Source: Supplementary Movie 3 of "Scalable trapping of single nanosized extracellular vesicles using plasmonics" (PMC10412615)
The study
The authors build a chip called geometry-induced electrohydrodynamic tweezers (GET). A gold film carries circular arrays of nanoholes, each with an empty central void region. An a.c. electric field across the fluid channel drives electro-osmotic flow along the gold surface. The authors test how this affects nanosized particles in solution.

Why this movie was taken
Other movies use polystyrene beads; this one uses extracellular vesicles (purchased exosomes, CD63+, about 30-150 nm by tracking analysis, in solution). No cells are filmed. The vesicles carry FITC, a green dye, shown here in grey: brighter means more fluorescence. It is a single wide-field fluorescence view of many sites on one chip. The repeated large circular patterns are probably the nanohole arrays and the dark central discs their void regions; there are no labels. The matching figure uses a 3.5 kHz field; the movie's own setting is not stated. No clock or scale bar is visible in the supplied frames; frame interval and pixel size are not given.

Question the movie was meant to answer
Where are the fluorescent vesicles relative to the array sites, and how do their number, brightness and position differ between sites and over time?

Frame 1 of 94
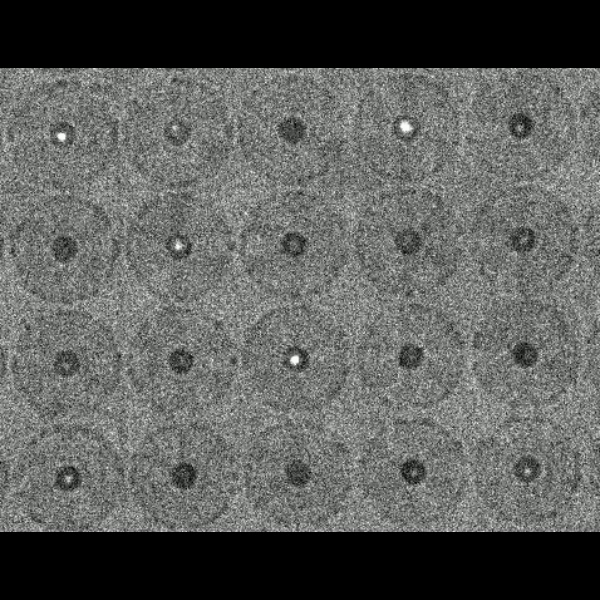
The particles here are extracellular vesicles, cell-derived membrane sacs of about 30-150 nm that carry the tetraspanin CD63. Away from their source cells they have no motility, so in still fluid Brownian motion would disperse them. The chip sets fluid flow against that diffusion: in a related a.c. electro-osmotic device, flow along the gold converges on unpatterned regions and leaves a stagnation zone at their centre, where single vesicles can be held (PMC13002945). The movie tests whether objects as small and variable as vesicles gather and stay there.

Vesicles already appear to occupy many sites, so the movie probably begins after loading. Four of the twenty complete sites hold a strong FITC spot inside the presumed void. Several others hold fainter spots, including the two end sites of the bottom row, the top of the right-hand column and the second top-row site, where the spot sits off-centre. Some voids show no clear spot, and no comparably bright one lies between sites, although dim free vesicles could be lost in the noise.

The uneven brightness could reflect several vesicles or an aggregate at one site, or differences in vesicle size, dye load or height relative to focus. These vesicles are below the resolution limit, so spot width does not measure their diameter. One frame cannot separate trapping from sticking to the gold, nor show whether the field is on.

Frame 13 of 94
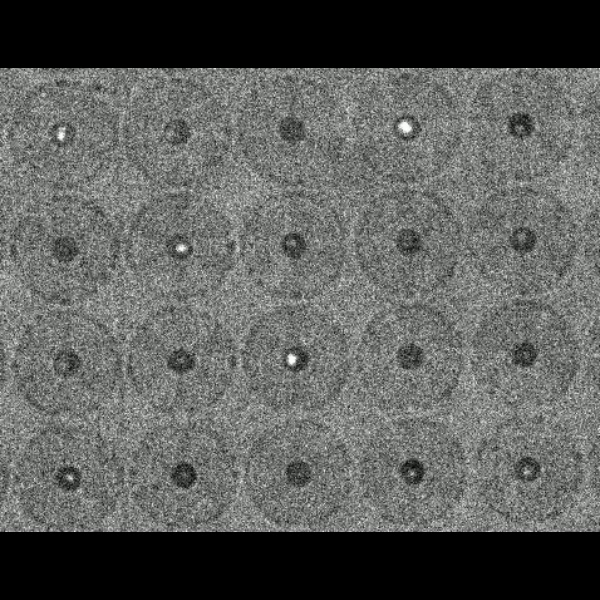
The bright vesicles, or small clusters of them, are being held within their voids without being locked in place. All four strong FITC spots remain in their original sites, yet all four shift back and forth relative to their fixed void rims, the one in the fourth top-row site least. Their moves are unsteady and differ between sites, so stage drift cannot explain them.

This fits Brownian motion working against a restoring influence, probably the converging electro-osmotic flow, and makes rigid sticking to the gold unlikely for any of the four. A loose tether remains possible, and the field state is still unseen. The top-left spot ends stretched along one axis, which could mean movement during the exposure or more than one vesicle.

Dimmer vesicles behave the same way. The bottom-left one shifts within its void, and the fainter signals at the right-hand ends of the top and bottom rows also change position. In the second top-row void a dim vesicle jumps from one side to the other by frame 5, wandering more widely than any bright one, and its signal is weaker and less distinct after frame 9. It may be bleaching or slipping away, but no bright vesicle arrives and none escapes.

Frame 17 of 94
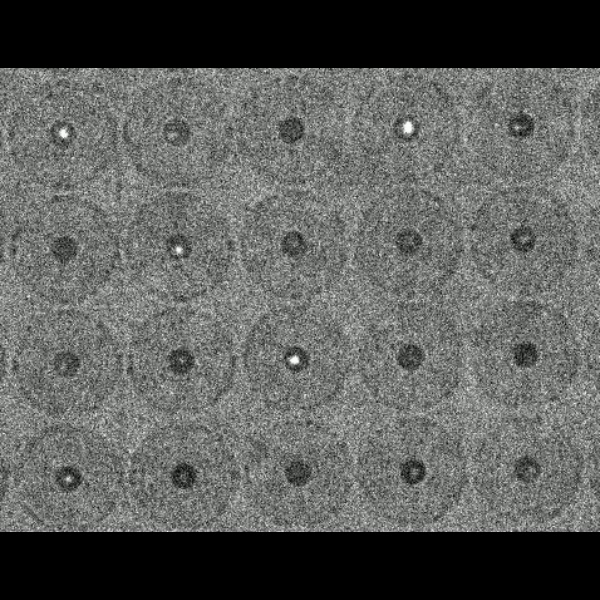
The four bright vesicles, or small clusters of them, stay confined, each wandering independently within its void. The third-row FITC spot moves from one side of its void toward the middle. The top-left one crosses from one side to the other, and the second-row one passes near the middle at frame 15 and ends off-centre by frame 17. Moving both inward and outward without leaving is what diffusion inside a trap would produce, probably with converging flow as the restoring influence, though a short tether could look similar.

The vesicle in the fourth top-row site, the steadiest until now, shifts sideways past its void centre, more than measurement noise would allow, which weakens the case that it is stuck to the gold. The second-row spot is compact, and its light differs too little from other frames to suggest any loss of material.

No bright vesicle arrives or escapes. The fainter signal in the bottom-left void persists and changes position, consistent with a dimmer held vesicle, and the signals in the right-hand column remain above those of the empty voids.

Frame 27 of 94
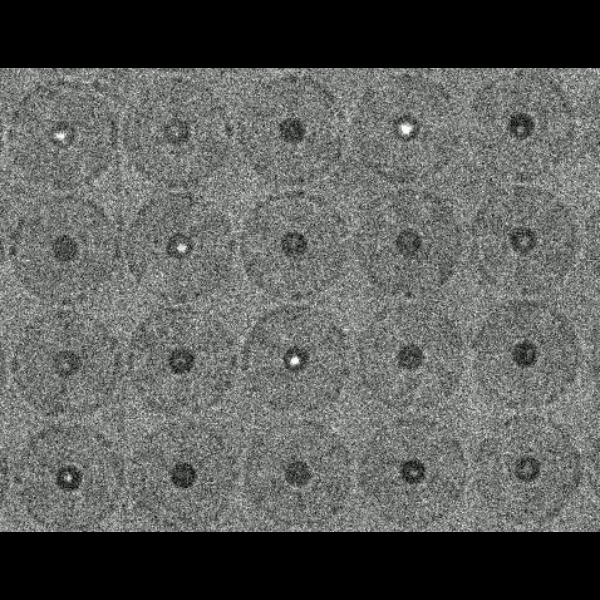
The four bright vesicles, or small clusters of them, stay held in their original voids, and their wandering does not grow with time. Freely diffusing vesicles should spread ever farther, so this bounded motion supports a continuing restoring influence, probably the converging flow, although a short tether still fits. The third-row FITC spot swings toward one side of its void and back across it, and even the one in the fourth top-row site moves from side to side. The second-row vesicle keeps a nearly constant brightness.

The third-row vesicle is losing signal. Its total FITC light, summed over the void, is roughly a quarter lower by frame 27 than at the start, while the other bright sites keep theirs. A chip-wide fall in illumination cannot explain that, and the spot narrows rather than spreads, so defocus is also unlikely. Bleaching of its own dye, or gradual loss of dye or of cluster members, would fit. By contrast, the top-left spot becomes dimmer at its peak and broader at frame 27 without losing total light, so its light is only spread, by motion or a height change.

No bright vesicle arrives or leaves. Dim signals persist in the bottom-left and right-hand column voids and shift position more than a fixed optical feature would, so dimmer vesicles are probably held there too.

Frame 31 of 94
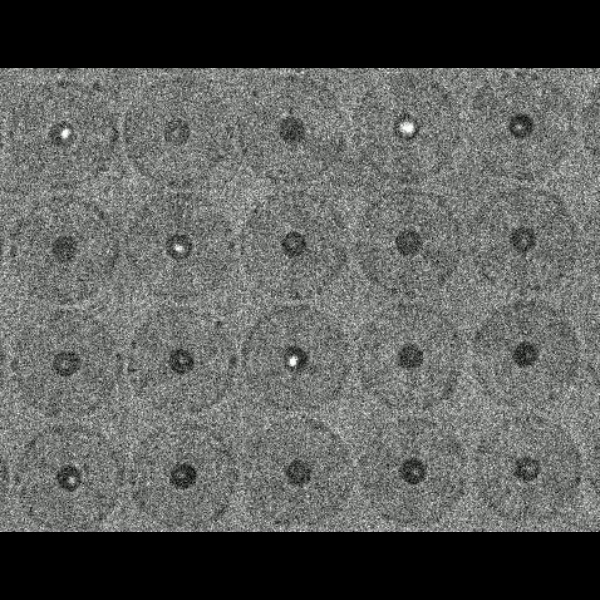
The confined vesicles keep exploring their traps, and the top-left one shows it best: its FITC spot crosses from one side of its void to the other between frames 27 and 31, in two steps of similar size. It also becomes compact and bright again, so its earlier dimming was probably a change in height or blur from motion rather than lost material. The second-row vesicle drifts the opposite way at about the same brightness, while the third-row and fourth top-row vesicles make smaller shifts. Such uncorrelated motion again points to thermal agitation of each vesicle inside its own restoring flow, though a loose tether is not excluded.

The fainter bottom-left signal moves from its void centre at frame 29 to well off-centre at frame 31. It is far above the level of empty voids, and a fixed optical feature should not shift this way, so a dim, mobile vesicle is very probably held there. No bright vesicle arrives or escapes.

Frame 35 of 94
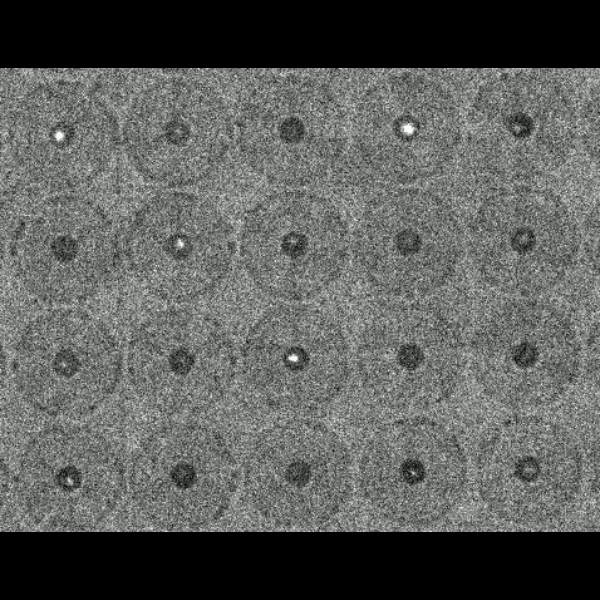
The top-left vesicle, or small cluster, reverses its last excursion: its FITC spot moves back through the middle of the void and ends on the opposite side by frame 35. It passes through a slightly broader, dimmer phase at frame 33 without losing total light, then becomes compact again, consistent with motion blur or a brief height change. Because its excursions fall on both sides of the void centre, a tether would need an anchor near that centre. A restoring flow converging there explains this more simply, though the evidence is still indirect.

The second-row vesicle crosses its void centre between frames 31 and 33, its spot dimming at the peak, then stays off-centre on the far side with partial recovery. The third-row spot shifts slightly and stretches, while the fourth top-row vesicle remains nearly steady, perhaps because it is held more stiffly or is a larger, slower-diffusing cluster.

The bottom-left signal still wanders, supporting a dim mobile vesicle. Fainter signals in the right-hand column voids persist above the level of empty voids, and no bright vesicle arrives or escapes.

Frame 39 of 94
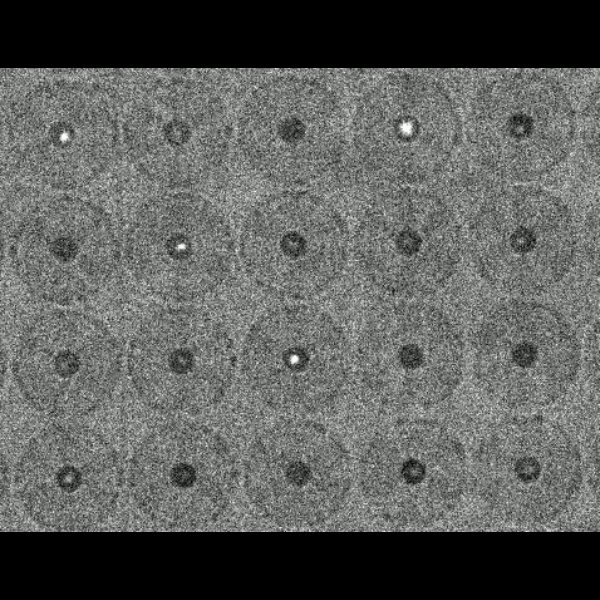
The second-row vesicle, or small cluster, gives a reversible fading episode. Its FITC spot turns dim and broad near the void centre at frame 37, then compact and bright again, slightly off-centre, by frame 39. Its total light is not reduced while it is broad, so no dye or vesicle is lost. The vesicle more likely moves through focus or blurs as it jiggles during the exposure. If it does move in height, its hold along the vertical direction is probably loose as well. In a related device the flow holds vesicles sideways, while an attraction to the surface balances the vertical drag (PMC13002945).

The top-left vesicle comes back from its outer position, reaching the middle at frame 37, but carries on to the other side by frame 39. Repeated crossing of the centre again fits Brownian motion in a restoring flow, without proving it. The third-row spot loses its stretched shape, so that stretch was probably motion rather than two separated vesicles. The fourth top-row vesicle barely shifts.

The bottom-left spot is broader and weaker at frame 39 but not gone. All four bright sites stay occupied, with no bright arrivals.

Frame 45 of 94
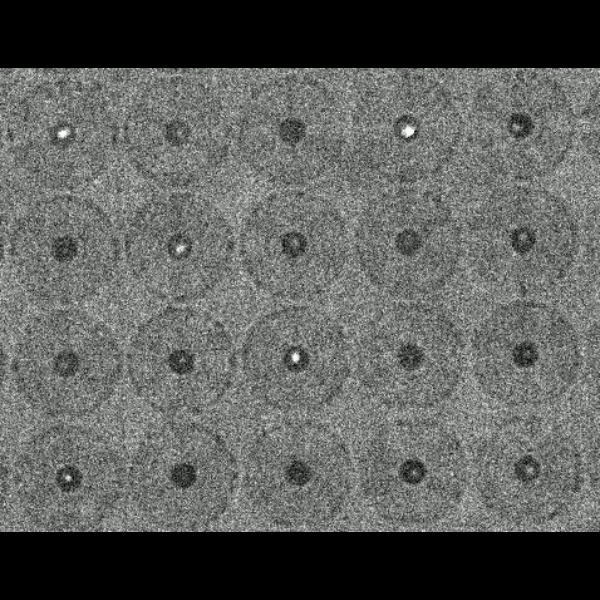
The vesicles, or small clusters of them, remain confined while continuing small, independent Brownian-like excursions. The top-left one returns from its off-centre position through the void middle and slightly past it by frame 43, then its FITC spot stretches at frame 45. The second-row one also crosses the middle, but dims and stretches along one axis at frame 43, recovering only partly by frame 45. Its total light stays within its usual range, so motion blur or a height change remains likelier than bleaching or loss.

The fourth top-row vesicle now makes one of its wider excursions, moving off-centre by frame 41 and farther by frame 45, so it is held closely but not fixed. The third-row one moves to one side of its void by frame 43 and stays there.

The bottom-left signal sharpens again from frame 41, which strengthens the case for a dim vesicle held there throughout. The fainter spot in the top-right void is clearest at frame 43 and weaker by frame 45. It has been present above the level of empty voids since the start, so this is a held dim vesicle fluctuating rather than a capture or an escape. All four bright sites stay occupied.

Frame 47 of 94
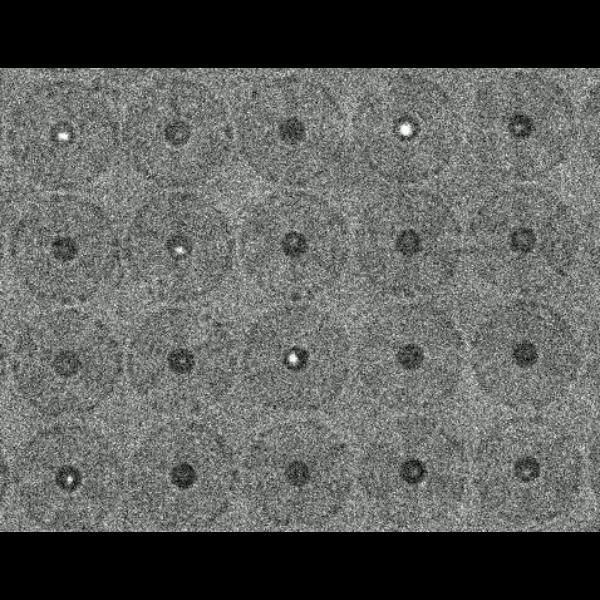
The vesicles, or small clusters of them, stay trapped while each takes another step of its own. The one in the fourth top-row site undoes its last excursion, its FITC spot returning close to the void centre. Even the steadiest vesicle is therefore displaced and recovers, as expected of a trap, probably set by the converging flow, rather than adhesion to the gold. The third-row vesicle moves to another side of its void, and its spot stays slightly elongated, as motion during the exposure could produce.

The top-left and second-row vesicles shift by similar amounts within their voids. The second-row spot looks more compact and remains the weakest of the four, but its total light is about what it has been throughout, so there is no sign of bleaching or loss at this site.

The bottom-left signal is clear and compact and moves across its void, consistent with a dim, mobile vesicle. No bright vesicle arrives or escapes.

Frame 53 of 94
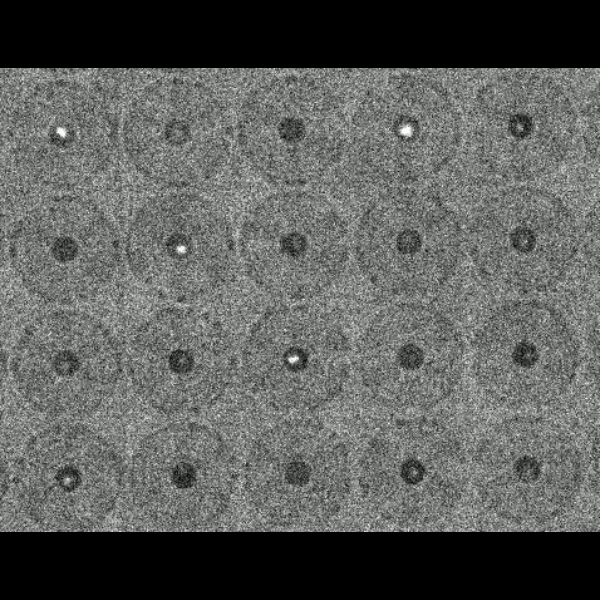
The second-row vesicle, or small cluster, regains its peak FITC signal: its spot is dimmer at frame 49, then compact and clearly brighter by frames 51 and 53. Its total light hardly changes, so bleaching or loss is unlikely to be the cause. Changing height relative to focus, or motion blur, fits better.

The third-row vesicle, in contrast, is truly losing signal. Its total light at frames 49 to 53 is about a fifth lower than at frames 45 to 47, continuing the decline seen earlier, while its spot stays narrow. Bleaching, or loss of dye or of part of a cluster, could cause this. It also wanders widely, crossing its void by frame 49, moving back out by frame 51, then returning partway inward with its spot slightly stretched. That stretch follows two compact frames, so motion during exposure is likely, though two vesicles briefly separating cannot be excluded. The top-left vesicle moves through its void to the opposite side, while the fourth top-row one shifts less. This is again bounded, independent motion, as expected of diffusion within separate traps.

The bottom-left spot moves well off-centre at frame 49, then broadens and weakens but remains visible, so loss is not shown. All four bright sites stay occupied, with no bright arrivals.

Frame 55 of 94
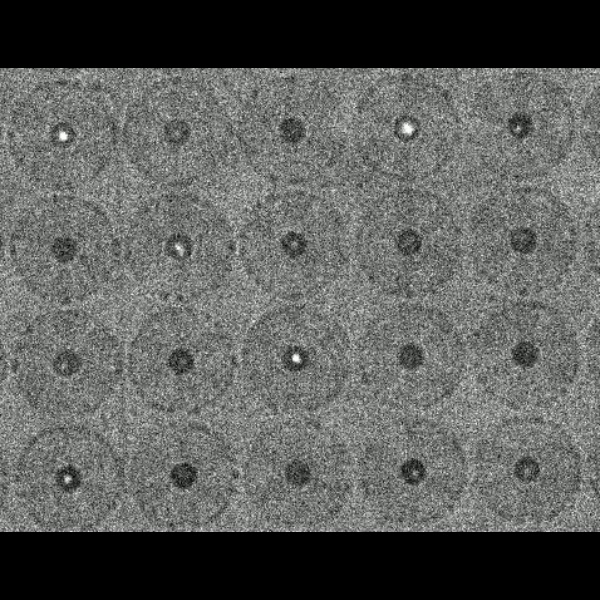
The third-row vesicle, or small cluster, moves back across toward its void centre, and its stretched FITC spot becomes a single compact one. Two vesicles separating would more likely have stayed apart or differed in position, so the earlier stretch was probably motion during the exposure, although two vesicles coming back together within the trap is not excluded.

The fourth top-row vesicle also returns toward its centre from an offset, while the top-left one passes through the middle to the other side. The second-row vesicle moves inward but its spot dims and elongates again with its total light little changed, just after recovering, as expected if it repeatedly changes height or blurs as it jiggles.

The bottom-left void shows a compact faint spot again, so its weakening was not a loss. The faint central spot in the middle site of the second row has fluctuated above the level of empty voids since the start, so its brightening here is probably a dim, already held vesicle rather than a capture. All four bright sites stay occupied.

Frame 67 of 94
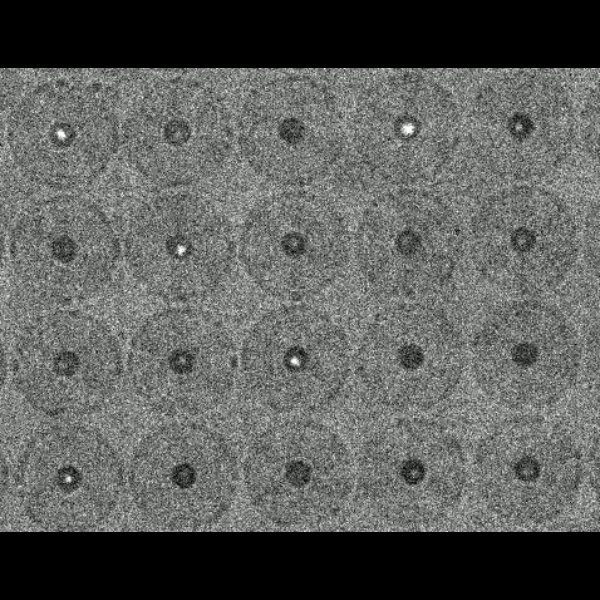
The second-row vesicle, or small cluster, makes its deepest reversible fade so far, which suggests that its trap holds it loosely. At frame 57 its FITC signal is a faint, stretched smear well to one side of the void, then it returns compact and bright by frame 59. Roughly four-fifths of its total light is still inside the void at frame 57, close to the limit of the noise, so the vesicle did not leave. An excursion out of focus, motion blur or both would spread the light this way. The other three bright vesicles stay bright at frame 57, so a drop in illumination cannot explain the fade. The spot stretches at frames 63 and 65 and ends off-centre.

The top-left vesicle makes wide excursions at frames 57 and 65, each about a third of the way to the void rim, and comes back after each. The third-row one visits several sides of its void, crossing it between frames 61 and 67, while the fourth top-row one barely shifts. The bottom-left signal also spreads and weakens at frame 57 and recovers. All four bright sites end occupied.

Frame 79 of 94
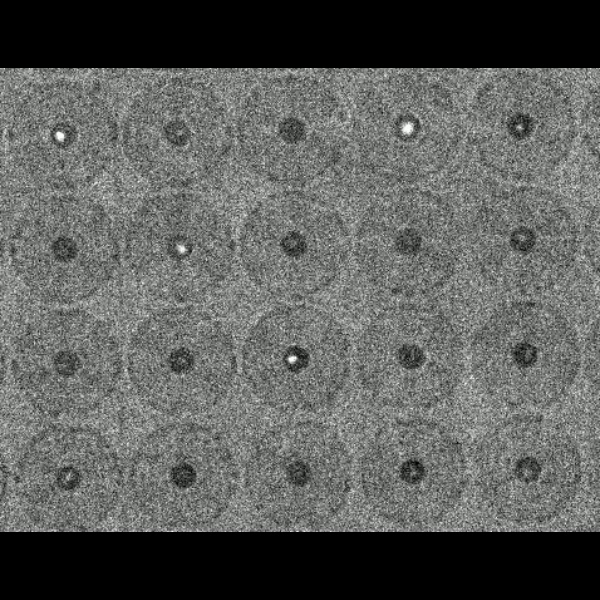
The vesicles, or small clusters of them, remain trapped, and the third-row one now shows a fade like those of its second-row neighbour. Its FITC spot dims and stretches at frame 73, then is compact and bright again, off to one side of its void, by frame 75. Its total light does not dip at frame 73, so the light is spread rather than lost. Loose confinement, in height or sideways, is therefore probably not peculiar to one site. The second-row vesicle crosses to the other side of its void by frame 69 and fades into a broad patch at frame 71, again with its total light kept, which fits defocus better than blur along one direction. It recovers and is compact again by frame 77.

Beneath its fade, the third-row vesicle keeps losing signal slowly: its total light is now roughly half of what it was at the start, so bleaching or loss of dye or cluster members continues there.

The two fade at different times while the fourth top-row vesicle stays bright and moves only modestly, so each responds to local, probably thermal, motion. The top-left vesicle wanders and ends off-centre. The bottom-left signal persists but is weaker and stretched by frame 79, so loss is not shown. All four bright sites stay occupied, with no bright arrivals.

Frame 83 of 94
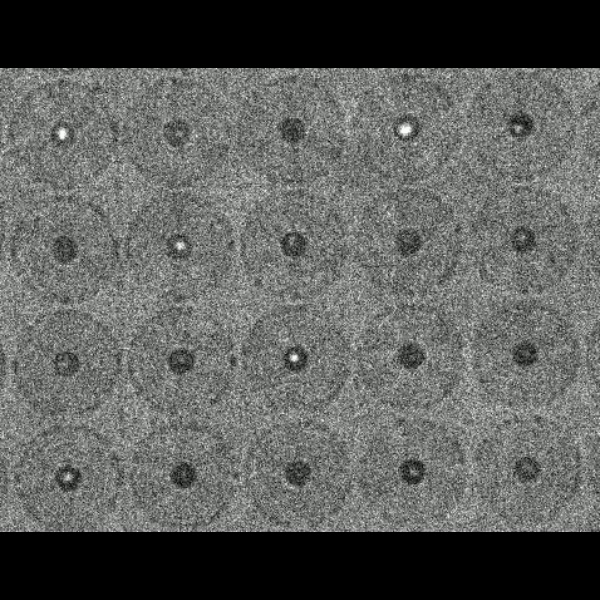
Three off-centre vesicles, or small clusters of them, happen to move inward in this interval. The top-left and third-row FITC spots move inward from one side of their voids, while the second-row spot returns from the other side. Because they approach their own void centres from opposite directions, stage drift or a uniform sideways flow cannot explain the moves. The fourth top-row vesicle instead shifts slightly to the other side of its centre by frame 83.

This need not mean a stronger pull. Over the movie so far, the average displacement is nearly as large after one new image as after many, so each vesicle mostly forgets its position between images. Its relaxation in the trap is therefore faster than the imaging, and inward steps from off-centre positions are simply what bounded Brownian motion gives. The confinement fits converging flow, but single steps do not report the flow itself.

The second-row spot keeps its brightness as it nears the centre. The bottom-left signal becomes compact and brighter again, so its last weakening was not a loss. The faint spot in the middle second-row void fluctuates but stays above the level of empty voids. All four bright sites stay occupied.

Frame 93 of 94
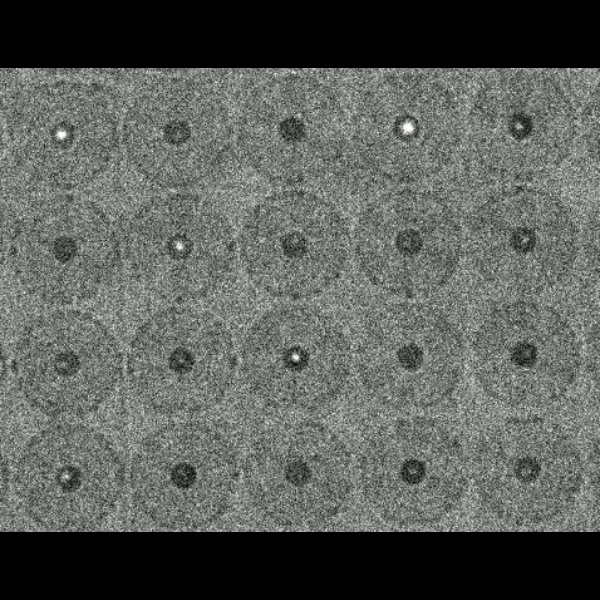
The vesicles, or small clusters of them, end the movie in the same four bright sites, each still wandering around its own stable position. The fourth top-row vesicle makes its widest excursion of the movie at frame 85 and is back near the centre by frame 87, so even the steadiest one is not stuck to the gold. The third-row FITC spot is far to one side at frame 85, partly back at frame 87, out again at frame 89, then across to another side by frame 93. The second-row one makes a short excursion at frame 91 and comes back without a deep fade.

The third-row vesicle ends with less than half of its starting light, while the other three bright ones keep theirs, so bleaching or loss of dye or cluster members is local to that site. The brightest vesicle has strayed least, about 1.5 against 1.9 to 2.1 units for the other three, where the void radius is about 11. A larger, slower-diffusing cluster might explain that, but the dim bottom-left vesicle strays no more than those three, so brightness alone does not predict wandering.

Mobile faint signals persist in the bottom-left, middle second-row and three right-hand column voids (all but the third row). Repeated recentring favours trapping over rigid sticking, but without seeing release when the field is off, a loose tether cannot be excluded from this movie alone.

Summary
Extracellular vesicles have no motility, so Brownian motion should disperse them. On this chip, a.c. electro-osmotic flow along the gold probably converges from the surrounding nanoholes and carries them toward each void, as in a related device where vesicles are held in central stagnation zones (PMC13002945). The movie begins after loading. At frame 1, four of twenty complete sites hold bright FITC-labelled vesicles or small clusters, and the same four are occupied at frame 93. At least five other voids hold dimmer spots that also move: bottom-left, middle second-row, and the right-hand column except its third row. A sixth, in the second top-row void, is clear only up to about frame 9. Each bright vesicle wanders independently by about 14 to 19% of the void radius, without spreading farther over time. The second-row vesicle fades at frame 57 and recovers by frame 59, and the third-row one fades at frame 73 and recovers by frame 75. Nearly all the light stays in the void each time, so it was spread by defocus or motion blur. Separately, the third-row vesicle loses more than half of its light over the movie. Flow, field state and loading were never seen, so the mechanism is inferred.

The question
The movie answers this partly. Bright vesicles lie inside the presumed voids, never visibly between sites, and their number stays at four (frames 1, 31, 45, 67, 93). With the dimmer mobile ones, at least nine of twenty sites are filled throughout. Four more hold steady faint central flecks that could be vesicles or optical structure, and six look empty. Brightness differs: the fourth top-row site is strongest, and the display is near its ceiling there, so differences are understated. The third-row site dims steadily (frames 1–93), while the other three bright ones do not. Positions fluctuate independently without net escape (frames 31–35, 79–83, 85–93), and each vesicle mostly loses memory of its position from one image to the next, so its trap relaxes faster than the imaging. Vesicle number per spot is unresolved, and dim free vesicles could be missed. This movie shows no field-off release. In the study's Supplementary Movie 4, vesicles at the other sites fade or leave within about 20 frames of the a.c. field going off, while one held by a laser stays, which argues against tethering as the general cause.

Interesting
First, the brightest vesicle strays least, as a larger, slower-diffusing vesicle or cluster might. Yet the dim bottom-left vesicle strays no more than the other bright ones, so wandering is not simply set by brightness. Confidence is low with five sites. Track many size-sorted vesicles at several voltages, then switch the field off and measure their free diffusion.

Second, one bright vesicle loses light while its neighbours, under the same illumination, do not. Its spot narrows as it dims, so defocus is unlikely. Bleaching of a more fragile dye load, dye leakage, or a cluster shedding members could each do this. The decline is clear; its cause is not. Look for stepwise drops at higher speed, vary the light dose, and mix two differently dyed batches to see whether colours share a spot.

Third, brief fades keep their total light. The vesicles therefore probably keep their dye during fades and may move in height. Confidence is moderate for this, but low for intact membranes, because how FITC is attached is not stated and fluorescein emission also depends on pH (PMC10934543). Use three-dimensional tracking, a pH-insensitive dye, and a lumenal dye with a membrane dye.

